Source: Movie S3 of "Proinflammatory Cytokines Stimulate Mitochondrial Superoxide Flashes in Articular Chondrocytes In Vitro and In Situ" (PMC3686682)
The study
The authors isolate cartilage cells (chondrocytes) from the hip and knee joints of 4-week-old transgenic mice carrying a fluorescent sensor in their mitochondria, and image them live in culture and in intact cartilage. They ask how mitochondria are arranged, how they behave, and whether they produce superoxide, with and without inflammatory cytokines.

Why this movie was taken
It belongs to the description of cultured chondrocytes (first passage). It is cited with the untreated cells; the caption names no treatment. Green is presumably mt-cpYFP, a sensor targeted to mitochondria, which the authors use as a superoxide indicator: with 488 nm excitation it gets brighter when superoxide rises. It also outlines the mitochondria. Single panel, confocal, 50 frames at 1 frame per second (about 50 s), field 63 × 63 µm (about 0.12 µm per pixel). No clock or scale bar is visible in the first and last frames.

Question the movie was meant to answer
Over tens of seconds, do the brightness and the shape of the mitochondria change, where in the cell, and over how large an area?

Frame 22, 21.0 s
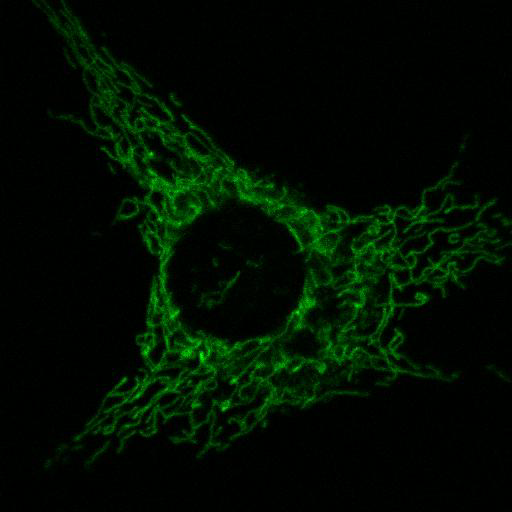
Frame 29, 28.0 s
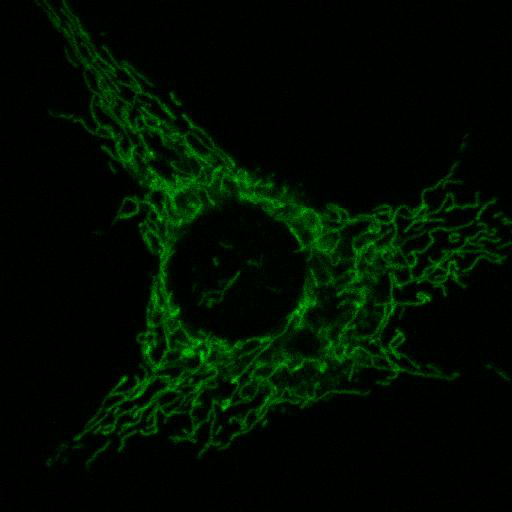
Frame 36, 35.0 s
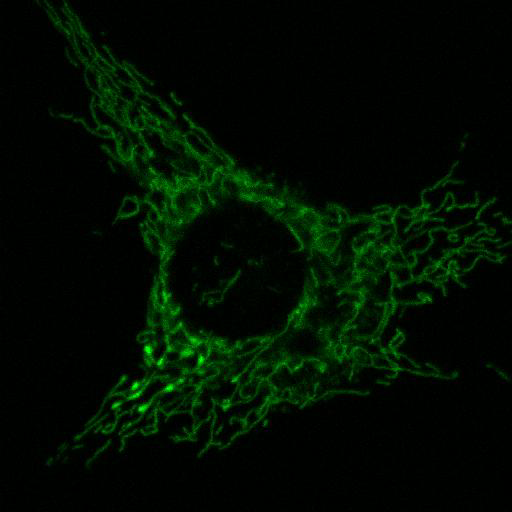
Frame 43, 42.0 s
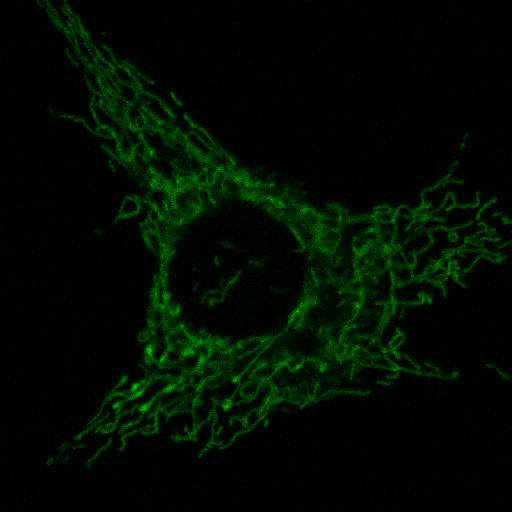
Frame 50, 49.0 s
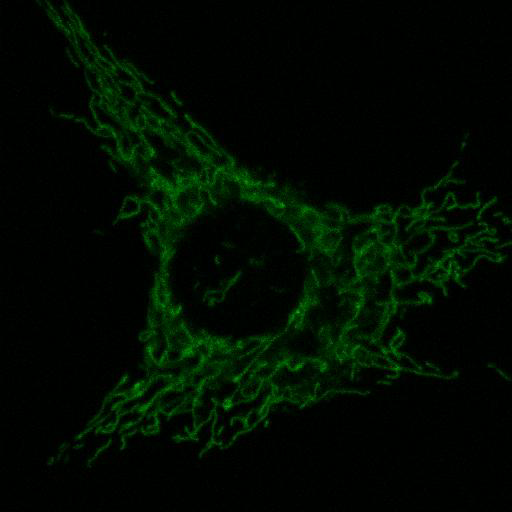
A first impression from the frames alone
The sensor signal rises about one frame before the filaments shorten into beads. Seen in frames: at 33 s the bright mitochondria are still largely extended, and by 35 s many are compact beads. Earlier notes place the shortening at 34 s, after roughly a third of the gain. Inference: the chemical change starts first and the mechanical change follows within about 1 s, so concentration of sensor by shortening cannot be the whole cause of the brightening. An inner-membrane event such as depolarization or ion and water movement could drive both. The beads are little wider than the filaments, so simple swelling is not evident, although widths are near the resolution limit.

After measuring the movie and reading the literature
Mitochondria brighten faster than they shorten into beads
In two flashes of mitochondria in cartilage cells, most or about half of the extra light appeared while the filaments were still largely stretched out, and their shortening finished one to several seconds later; only the slower of the two flashes shows light clearly coming first.

What cannot be tested comes first: at one frame per second, with no potential dye, inert marker or 405 nm channel in this movie, neither the cause nor a sub-second order can be settled.

A patch of filaments at the base of the lower process fires between 32 and 33 s. In the first bright frame they are largely extended, and one second later they are beads. Drift, clipping and control regions do not account for this.

Integrated along the filament, signal rises 27-36% in that first frame. In 4 of 4 regions it is further along than compaction, at 74-100% against 26-49%. Peak brightness keeps climbing afterwards because the filament compacts, which is where the reader's 'third of the gain' comes from. But 2 of 2 measured tips had already retracted by 0.34 and 0.58 um, leaving pixels darker than baseline, and compaction rises in that frame too. So a full one-frame lead is not shown here; the signal is merely more complete than the shape.

Other movies help once. In an IL-1beta flash in intact cartilage (Movie S6) the filament reaches 1.41 times baseline with its tip still in place. The tip empties over the next three frames and the neighbouring segment only later, and both stay empty after the signal is back to baseline. There light does precede visible shortening, with the caution that the tip is dim and focus is not controlled. Flashes in S2 and S4 do not decide the order, and in one of them signal and compaction jump together. The tally is 2 of 2 clearly shortening flashes with signal ahead in completion, and 1 of 2 ahead in onset.

The inference against simple concentration of sensor holds for the main flash, since compaction of a fixed amount would not raise the integral. That one membrane event drives both remains inference, supported only by other cells in the paper: potential falls, the 405 nm signal is flat, and cyclosporine A halves flash frequency.

The authors published this event as local swelling during a superoxide flash and describe its beads; none of Figures 1, 2, 4 or 5 plots shape against signal. The nearest paper opened, PMC5020656, shows reversible swelling that can be absent from a first flash and grows with later ones. Shortening with redox or pH events is known in axons. What remains is modest: timing in two flashes of a known kind. Two papers likely to bear on the order could not be read.

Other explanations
Onset order in the main flash (exclusive; judgement): same start with different speeds 50%, sensor first by under 1 s 40%, shape first 10%. The S6 flash favours sensor first; the tip motion in frame 34 favours a common start.
Sole-cause rivals:
1. Sensor concentrated by shortening: about 3%. Integrated signal rises 27-36% in frame 34 and then changes little while peaks sharpen (F2 smoothed peak 1.50>2.00, integral 1.30>1.35). It probably explains that later peak rise.
2. Focus or axial movement: about 5% in the main flash (quiet boxes flat); higher, about 15%, for the dim tip in S6.
3. Saturation, compression or display: about 2%.
4. Contraction first, causing depolarization, as the title of Lee and Yoon 2014 says (seen in the reference list of PMC5020656; paper not available). Not excluded at 1 Hz in the main flash; the S6 flash argues against it there.

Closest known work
Nearest opened: PMC5020656 (passages; mt-cpYFP in Drp1-depleted HeLa cells, by authors who cite their earlier work on the same swellings). Same: reversible local swelling during flashes; swelling indiscernible in the first of three flashes, so signal without visible shape change is known. Differs: no order of signal and shape in the passages read. What is left as new: timing within two flashes in chondrocytes.
PMC3686682 (source, opened): same event and beads, no timing.
PMC4802380 (passages): redox and pH events with shortening, pearl-on-string forms and re-elongation in axons; no order found in the passages read.
PMC3981180 (passages): flashes as pH rises of about 0.4 units with depolarization; no shape kinetics found.
PMC5331265 (abstract; word search without match): pH nature of flashes.
Not readable: PMC4002095 and PMC3296039.

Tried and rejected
- Peak brightness as the gain: mixes sensor change with compaction.
- Effective length and compaction index alone: both respond to uneven brightening; tip position and emptied segments were added.
- Half-maximum tip in S6: jittered between 17 and 25 px before the flash; replaced by segment signal.
- Component length at half of its own maximum in S2, S4, S6: merges with neighbours, does not decide order.
- Automatic detector on S1: 351 hits from moving mitochondria.
- My first statement that no other movie repeats the order was wrong; S6 was measured afterwards.
- Concentration, drift, clipping and focus as sole causes: see rivals.

